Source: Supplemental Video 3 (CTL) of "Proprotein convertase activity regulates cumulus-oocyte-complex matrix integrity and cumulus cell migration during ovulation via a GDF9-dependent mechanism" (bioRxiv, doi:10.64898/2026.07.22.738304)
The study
The authors use a pan-inhibitor of proprotein convertases (PCI) on mouse follicles, cumulus-oocyte complexes and isolated oocytes, and ask what these enzymes do during ovulation and in which cells.

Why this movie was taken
It is the untreated side of a control-versus-PCI comparison on oocytes stripped mechanically of their cumulus cells. Oocytes from PMSG-primed CD-1 mice were washed free of milrinone, a drug that prevents meiosis from resuming, just before loading. This file is the control (the paper's control is DMSO vehicle), with no PCI. One oocyte lies in one round microwell (label: Well 3) of an EmbryoScope+ time-lapse incubator at 37°C. Brightfield under red LED light, with no fluorescent marker. The incubator records about every 10 min in 11 focal planes; which plane is shown is not stated. The printed clock runs from 0.2 h to 15.9 h after loading. No scale bar.

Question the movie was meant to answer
What visible changes, if any, does a control oocyte without cumulus cells undergo during culture, and when?

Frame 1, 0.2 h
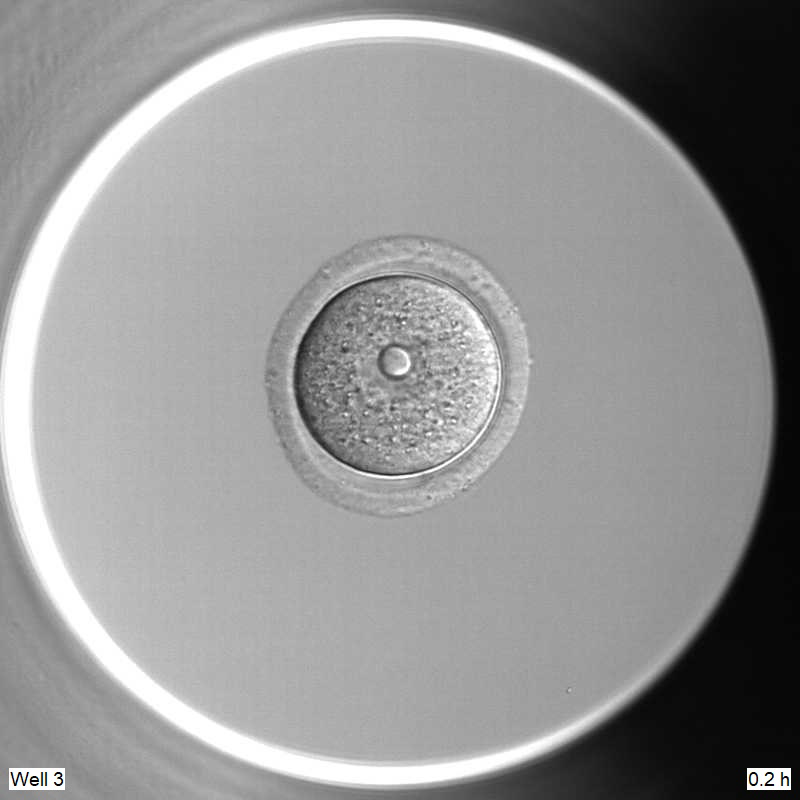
This fully grown mouse oocyte is still arrested in prophase of meiosis I. It keeps an intact nucleus, the germinal vesicle: a large, round nucleolus stands out near the cell centre in a smoother zone free of the granules (organelles and vesicles) that fill the surrounding cytoplasm. The nuclear envelope itself is only faintly suggested. The oocyte nearly fills its thick glycoprotein coat, the zona pellucida, and I see no polar body and no attached cumulus cells.

In the follicle, cGMP from the somatic cells enters the oocyte through gap junctions and inhibits the phosphodiesterase PDE3A, so cAMP stays high and PKA holds CDK1–cyclin B inactive. Milrinone replaces that brake by blocking PDE3A directly. With the drug just washed out and no cumulus cells present, cAMP should be falling. In other mouse oocytes, CDK1 then dismantles the nuclear envelope within a few hours, a spindle forms and moves to the cortex, and a first polar body is released before arrest at metaphase II.

This control shows what the oocyte can do on its own, with its convertases uninhibited. It gives the baseline for asking whether PCI acts on the oocyte directly or through the somatic cells. At 0.2 h, resumption is not yet visible.

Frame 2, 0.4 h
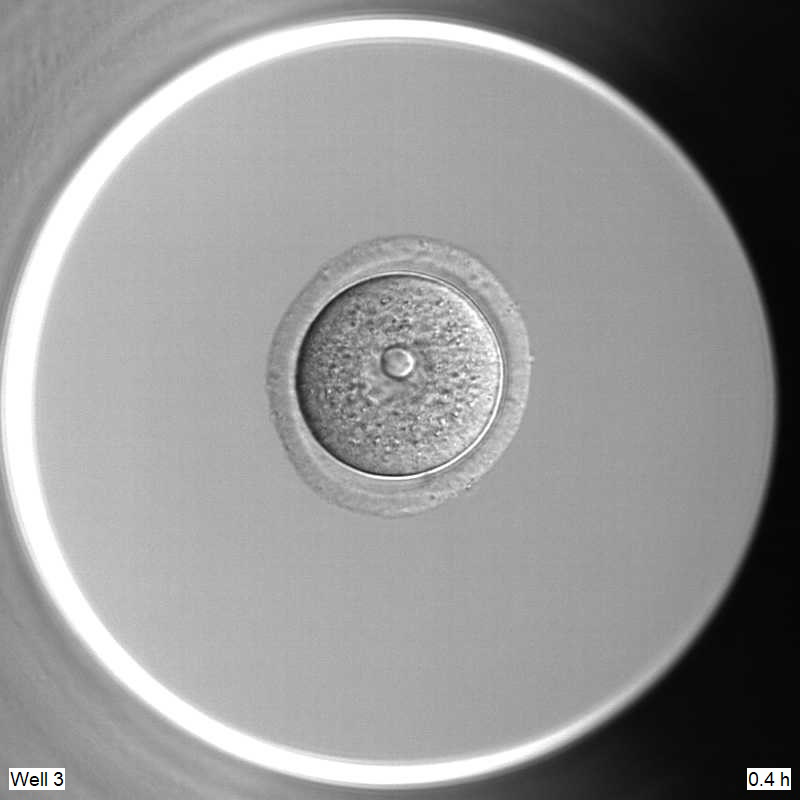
The oocyte is still in prophase I arrest about 10 minutes later. Its nucleolus remains a single compact body near the cell centre, so the germinal vesicle has probably not broken down. The nucleolus looks slightly less evenly round, and the smoother zone around it is less sharply set off from the granules. One frame cannot separate early nuclear remodelling from a small change in focus or tilt, so I don't count this as the start of breakdown.

The granule pattern has partly changed while the cell outline and zona have not, which fits organelles and vesicles jostling in a living cytoplasm, though a slight focus change could contribute.

A lag is expected. In other mouse oocytes, after milrinone washout PDE3A must first lower cAMP and PKA activity, then CDC25B must activate CDK1 while WEE1B is switched off. Those steps are probably under way but cannot be seen in brightfield.

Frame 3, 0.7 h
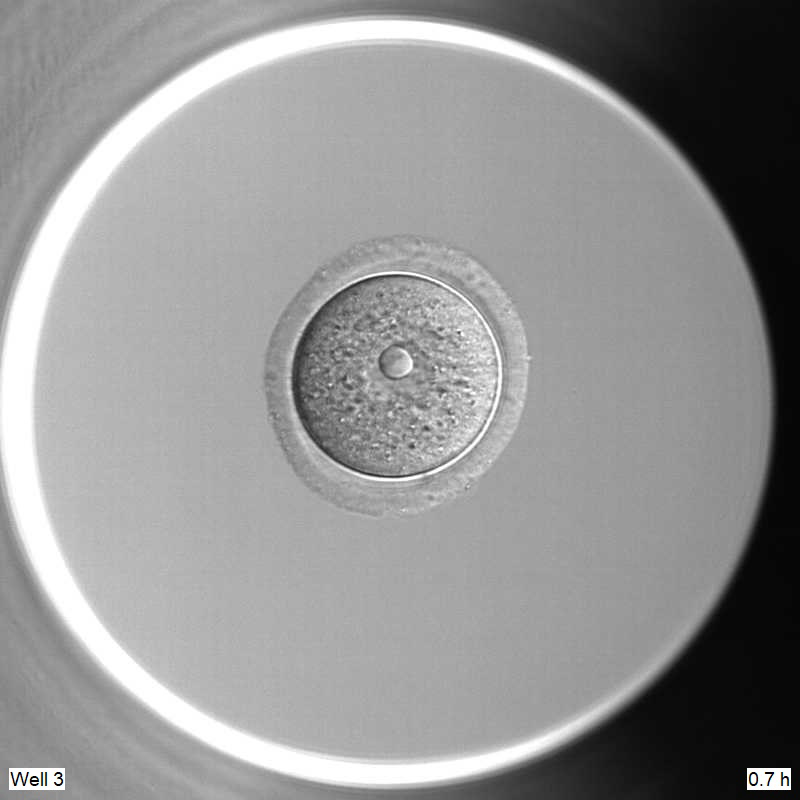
The oocyte still holds at prophase I. Its nucleolus is again a smooth, sharply bounded sphere near the cell centre, so the slight irregularity at 0.4 h was probably focus or tilt rather than early breakdown. In other fully grown mouse oocytes transcription is already largely silent, and this compact nucleolus-like body is mostly a store that persists until meiosis resumes (PMC8082495); it disperses around the time the germinal vesicle breaks down and the chromosomes condense. An intact nucleolus therefore suggests that CDK1 has not yet crossed its threshold, although the nuclear envelope itself is too faint here to confirm this.

The granules around the nucleus again form a different pattern, while the nucleolus keeps its place, the cell stays round and the zona is unchanged. Actin-driven stirring, known from other mouse oocytes, could move these organelles and help keep the nucleus central, but a small focus shift would also alter the pattern. About half an hour into the recording, any fall in cAMP has no visible consequence.

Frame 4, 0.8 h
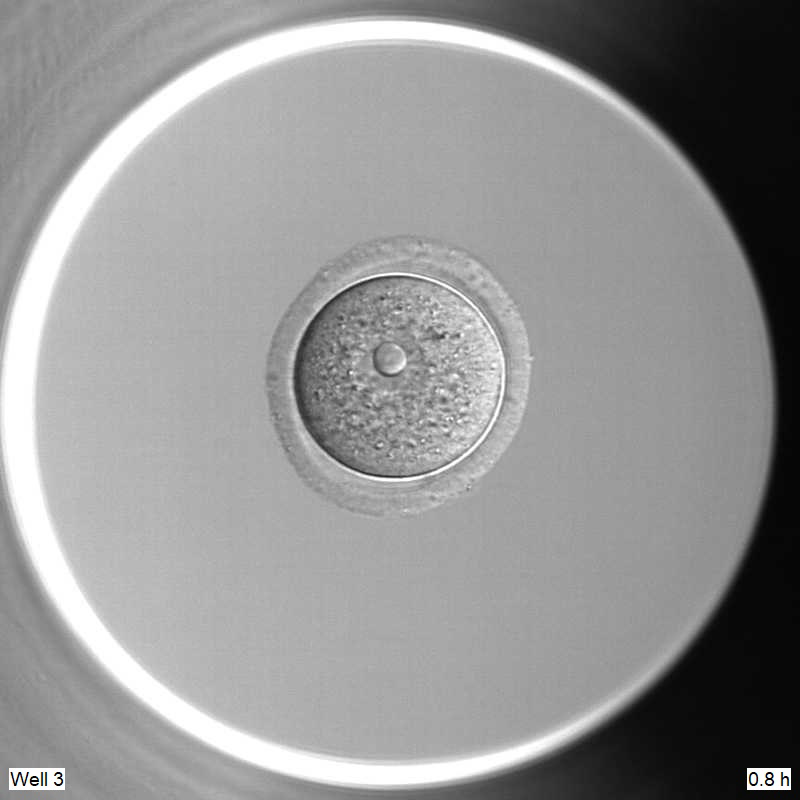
The oocyte remains in prophase I arrest, with its nucleolus still a single smooth sphere of about the same size, so there is still no sign of germinal vesicle breakdown. The nucleolus has moved by about half of its own radius relative to the cell edge and now sits slightly farther off centre, while the zona has barely moved; over the previous half hour it had hardly shifted. The nucleolus may have drifted inside the germinal vesicle, the whole nucleus may have been nudged by cytoplasmic stirring, or the oocyte may have rolled a little within its zona. The nuclear envelope is too faint to tell these apart, and one small step does not establish directed movement.

The granules are again rearranged, which could come from the same stirring or rolling, or from a slight focus change. At 0.8 h the oocyte is probably still in the lag after milrinone washout, with CDK1 activity below the level needed to dismantle the nucleus.

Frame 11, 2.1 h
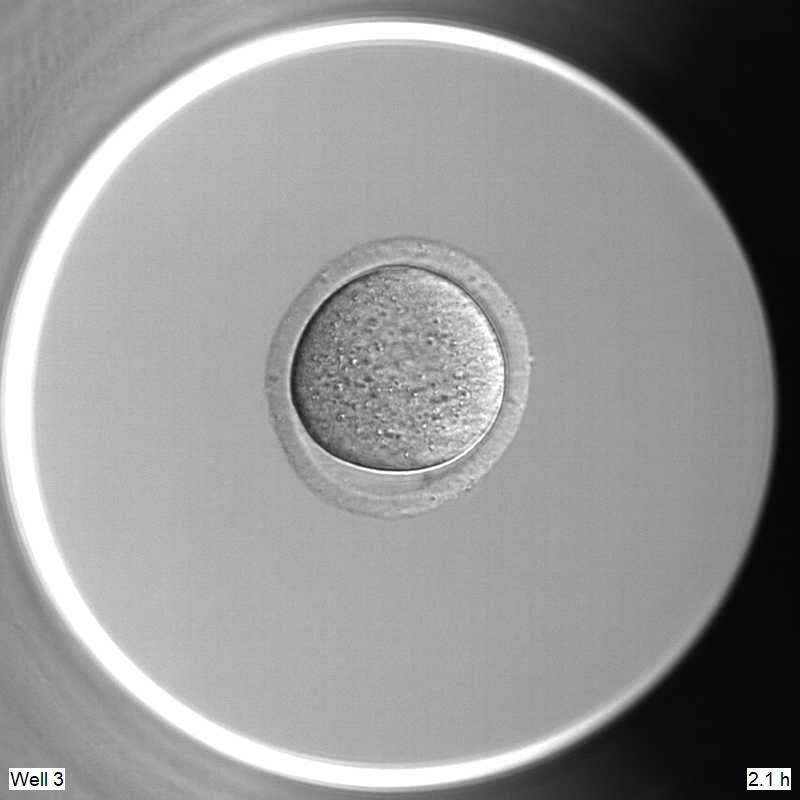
The oocyte has resumed meiosis: its germinal vesicle broke down soon after 0.8 h. The nucleolus is gone by 1.0 h and stays gone through 2.1 h. The ground it occupied does not fill in with organelles: granules stay about half as dense there as in the rest of the cell. A focus shift could hide the nucleolus briefly, but hardly for over an hour while the granules stay sharp. Its last shift, at 0.8 h, may have been early nuclear remodelling.

The abrupt loss fits switch-like activation. In other mouse oocytes, CDK1–cyclin B boosts its own activation, then phosphorylates lamins and nuclear pore proteins, while the nucleolus disassembles. This oocyte needed no cumulus cells to do it.

From about 1.7 h, the oocyte shifts toward one side of its unchanged zona, widening the perivitelline space opposite. Settling or cortical remodelling could explain this. The granule-poor central patch, inherited from the germinal vesicle, is plain at 2.1 h and may be where a spindle is assembling around condensing chromosomes, but brightfield does not resolve it. No polar body is visible.

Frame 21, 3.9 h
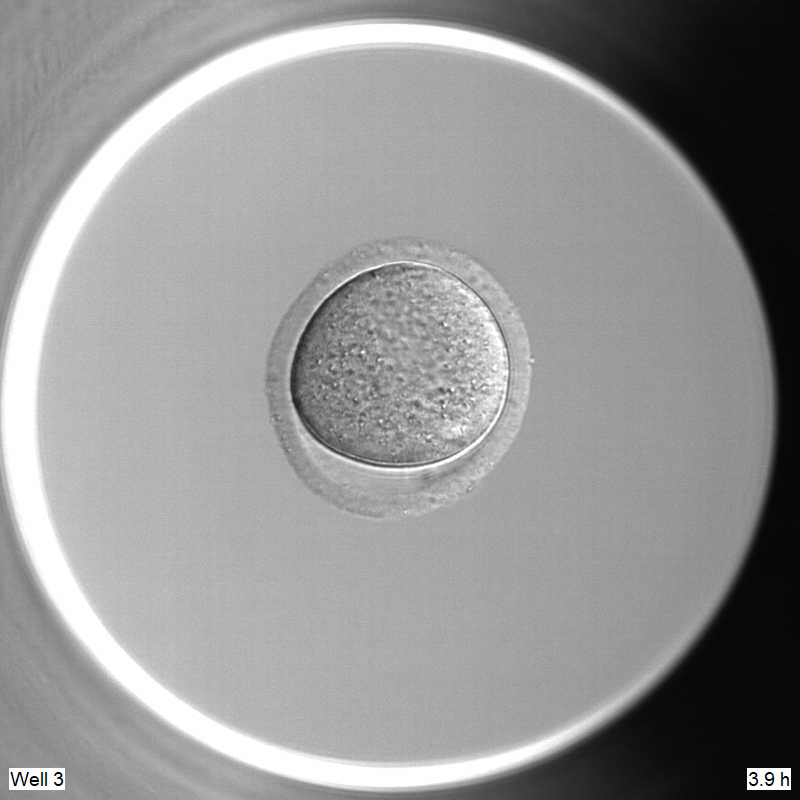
The oocyte is now probably in prometaphase of meiosis I, building its spindle. The nucleolus stays absent through 3.9 h, confirming germinal vesicle breakdown, and no polar body has formed. The smoother central patch seen at 2.1 h persists and becomes clearer from about 3.0 h, stretching from the centre toward the side where the oocyte lies close to its zona, while granules crowd around its flanks and the opposite half.

In other mouse oocytes, microtubule-organizing centres gather around the chromosomes and slowly sort into two poles over several hours, and the growing spindle excludes large organelles. That would produce such a zone, but its outline shifts with focus and no spindle or chromosomes are resolved, so I cannot claim migration toward the cortex.

The oocyte keeps its off-centre position and a smooth surface, widening only marginally. The wider perivitelline space is therefore largely established, and no cortical protrusion is visible. This quiet phase fits the long interval normally needed to attach chromosomes before anaphase.

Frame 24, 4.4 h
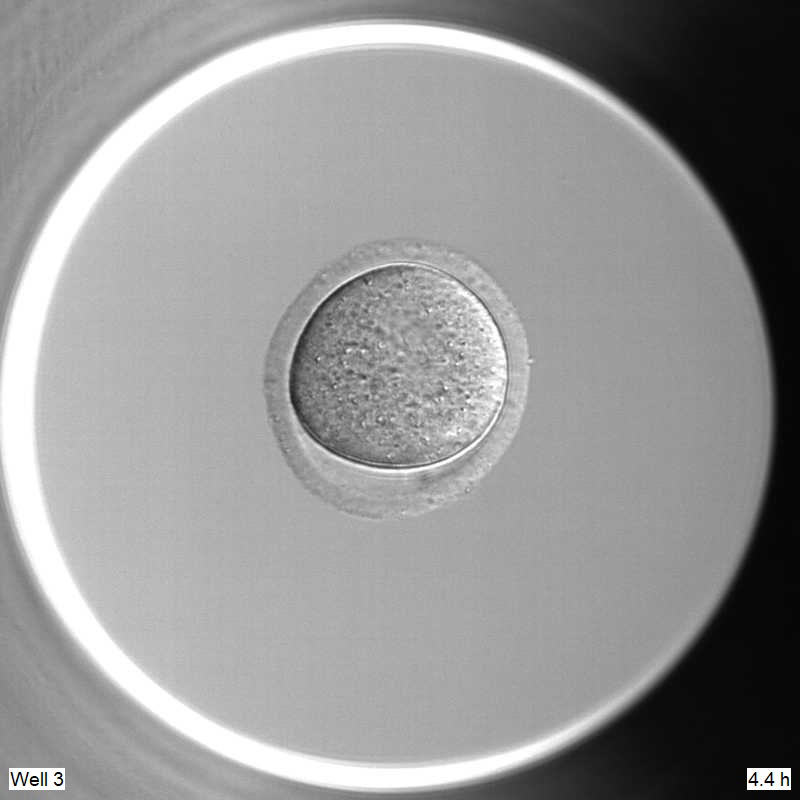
The oocyte remains in meiosis I without visible division, probably in prometaphase about 3.5 hours after germinal vesicle breakdown. Its outline stays smooth, its off-centre position in the zona holds, and no polar body or cortical bulge has appeared.

Granules keep rearranging inside this steady outline, so the cytoplasm is probably still being stirred, although small focus shifts contribute. The granule-poor patch has a softer border at 4.4 h but keeps its reach: few granules lie between the centre and about halfway to the edge on the side close to the zona, as at 3.9 h. The extension is therefore a lasting feature and no longer centred on the cell. An off-centre spindle that excludes organelles would give this, but half an hour shows no clear step outward.

In other mouse oocytes, unattached kinetochores keep the spindle assembly checkpoint active at this stage, restraining APC/C so that securin and cyclin B1 persist and homologous chromosomes stay together. A similar delay could explain the quiet here, but neither chromosomes nor checkpoint activity can be seen.

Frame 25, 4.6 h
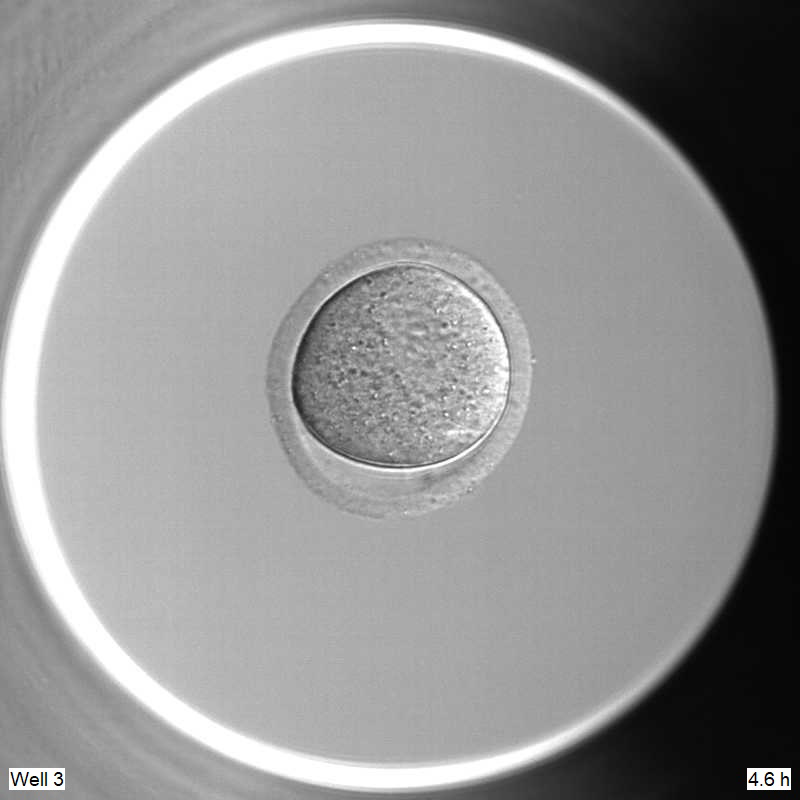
The oocyte is still in meiosis I, probably prometaphase, with no visible step forward in these 10 minutes. Its surface stays smooth, the perivitelline space keeps its shape, and no polar body or cortical bulge has appeared. The oocyte, zona and well all shift slightly together, so the cell has not moved within its coat.

Granules have again changed pattern, consistent with continued cytoplasmic stirring or a small focus change. The granule-poor area persists, vaguer than before, between the centre and about halfway to the edge on the side where the oocyte lies close to its zona. It could be the spindle region, lying off centre, but one short step gives no evidence that it is moving.

The quiet is not a sign of failure. In other mouse oocytes a bipolar spindle forms over 3–4 hours, and anaphase and the first polar body follow some 7–9 hours after germinal vesicle breakdown (PMC6168559); this oocyte is only about 3.7 hours past that point.

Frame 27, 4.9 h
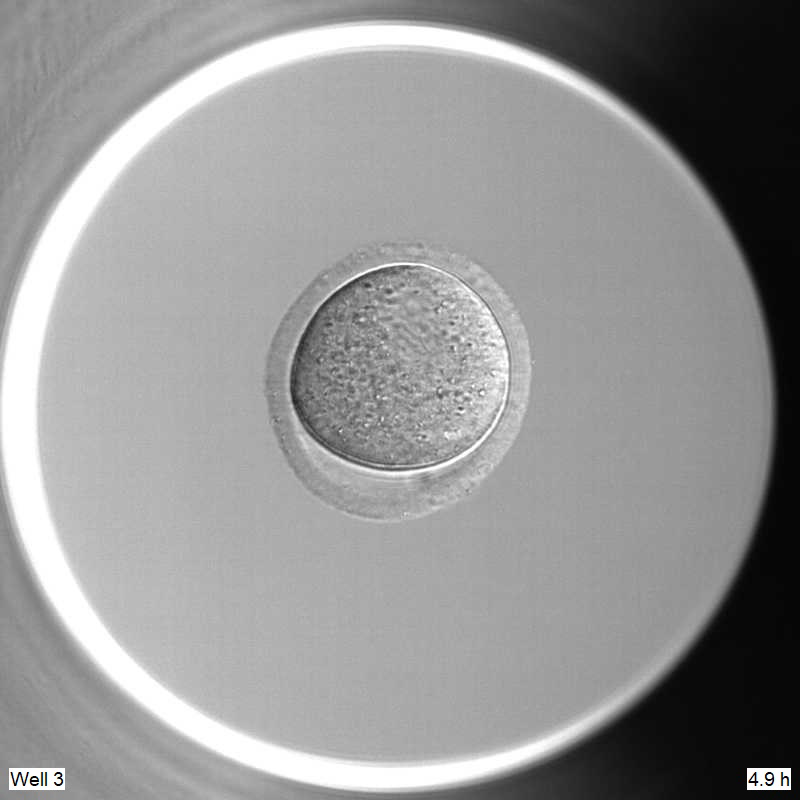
The oocyte remains in meiosis I about 4 hours after germinal vesicle breakdown, with no polar body and no cortical bulge. Its granule-poor area is clearer again at 4.9 h, reaching from near the centre to more than halfway to the edge on the side close to the zona, with granules along both flanks. This is the same place as at 3.9 and 4.4 h, so one domain persists while its sharpness varies. The oocyte's edge also looks different at 4.9 h, so focus probably changed here too.

A spindle that excludes organelles could produce this area; in other mouse oocytes an ER-rich layer and then mitochondria ring the spindle (PMC6959240). Migration to the cortex usually takes place 4–7 hours after germinal vesicle breakdown (PMC6168559), pushed by formin-2 actin, and it makes the later division highly asymmetric. The emptiest part of the area lay about 15% of the way from centre to edge near 3 h and lies about 35–40% of the way out around now. That slow outward drift suits a spindle beginning to move, although no spindle or chromosomes are seen.

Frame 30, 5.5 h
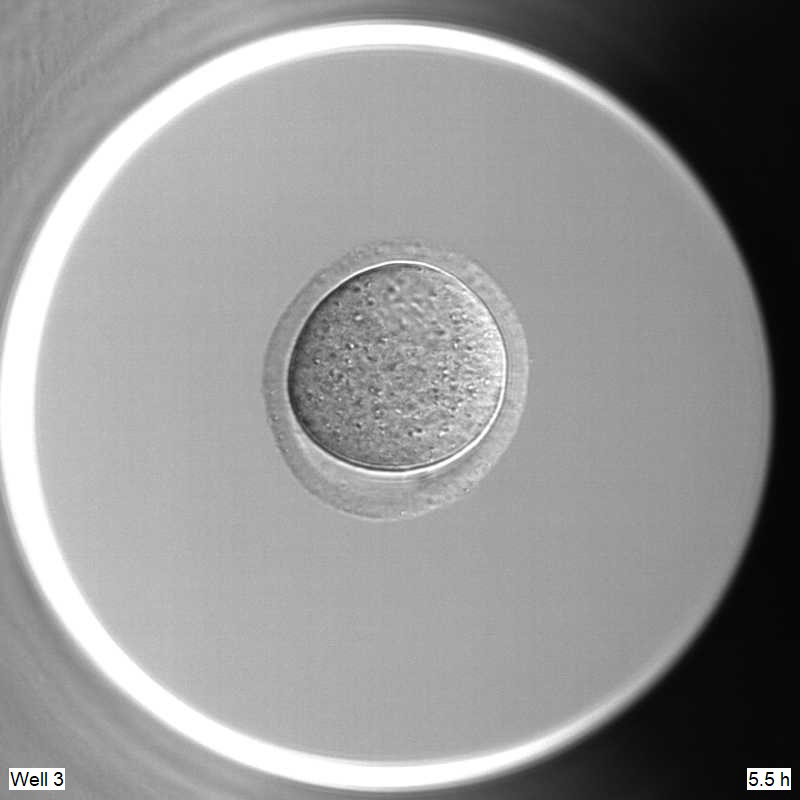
The oocyte is still in meiosis I about 4.5 hours after germinal vesicle breakdown, with no sign of anaphase: its outline stays smooth, and no polar body or cortical bulge appears. It keeps its off-centre position, because cell and zona shift together with the well.

Granules begin to fill the cell centre by 5.5 h, while the half of the cell closer to the zona keeps a smooth, granule-poor region about halfway out. The inner border of the region is therefore drawing back from the centre, as it would if an organelle-free spindle were moving outward and cytoplasm closed in behind it. The border is vague and focus may blur it, so single time points would not show this.

In other mouse oocytes at this stage, the spindle is usually bipolar and chromosomes are still correcting their attachments, while actin carries the spindle toward the cortex. This oocyte is probably doing the same, although neither spindle nor chromosomes can be seen.

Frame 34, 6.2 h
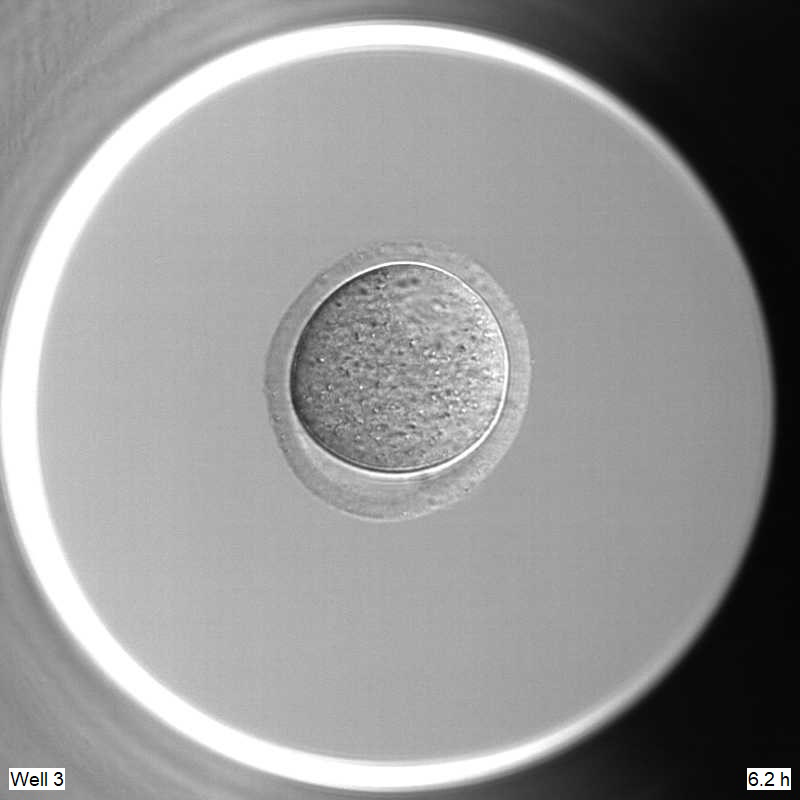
The oocyte is still in meiosis I, about 5.3 hours after germinal vesicle breakdown, with no visible step toward anaphase, but its interior has become polarised. From 5.5 to 6.2 h its outline stays round and smooth, its place within the zona holds, and no bulge or polar body appears.

Granules now fill the cell centre about as densely as elsewhere, and the smooth, granule-poor region lies in the outer part of the cell, some 60% of the way from the centre to the edge on the side close to the zona. It was nearly central at 3 h and about a third of the way out at 4.5–5 h, so it has moved outward over the past two to three hours. This is the time and direction expected of spindle migration in other mouse oocytes (PMC6168559), and is probably its trace here. The sharpness of the region still varies with focus, and no chromosomes are seen.

In other mouse oocytes, chromosomes nearing the cortex signal through Ran-GTP to build an actin cap above them, which marks where the polar body will form. If this region does hold the spindle, extrusion should begin near it, so the polar body's site will help test that guess.

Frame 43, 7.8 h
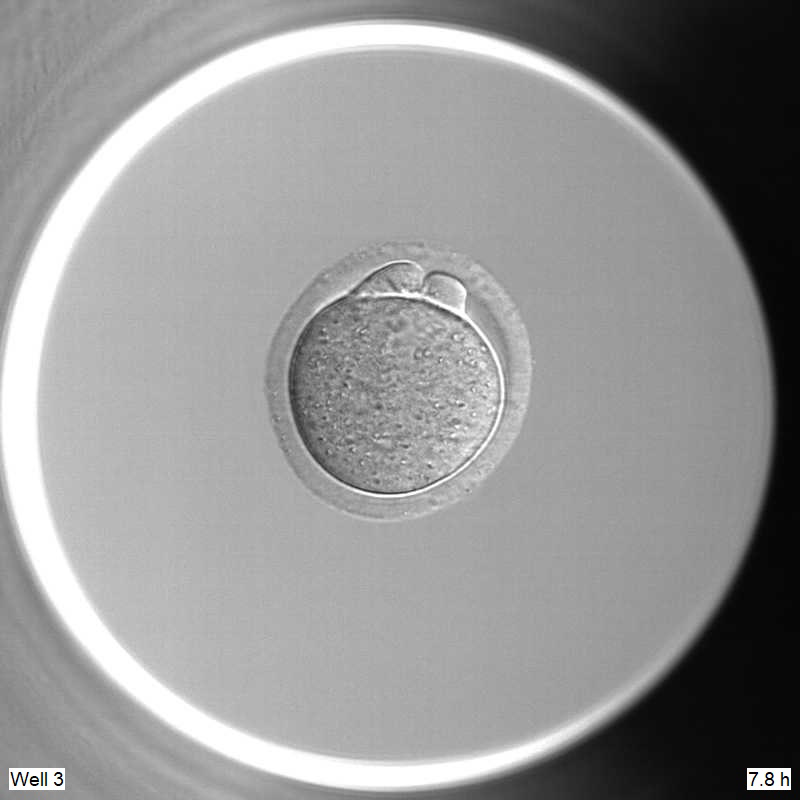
The oocyte has divided asymmetrically, or is just finishing: first polar body extrusion begins after 7.6 h, when the outline is still smooth and round, and within about 10 minutes, by 7.8 h, two clear lobes stand on the cortex. This is about 6.6–7 hours after germinal vesicle breakdown, at the early edge of the 7–9 hours seen in other mouse oocytes (PMC6168559).

The lobes emerge on the side close to the zona, over the granule-poor region that had moved out there; a small smooth patch still lies beneath them at 7.8 h. That supports my guess that an off-centre spindle lay there. Their near lack of granules suggests that most organelles stay in the oocyte. The lobes push the oocyte across its zona by about a tenth of its diameter, closing much of the old perivitelline gap, and its surface flattens beneath them.

In other mouse oocytes, APC/C destroys securin and cyclin B1, separase frees homologous chromosomes, falling CDK1 activity lets actin drive the spindle into the cortex so that it protrudes (PMC6168559), and an actomyosin ring pinches off the polar body. The two lobes may be one bilobed or fragmenting polar body, or a polar body beside a transient bleb. Chromosome separation and completed cytokinesis are not resolved.

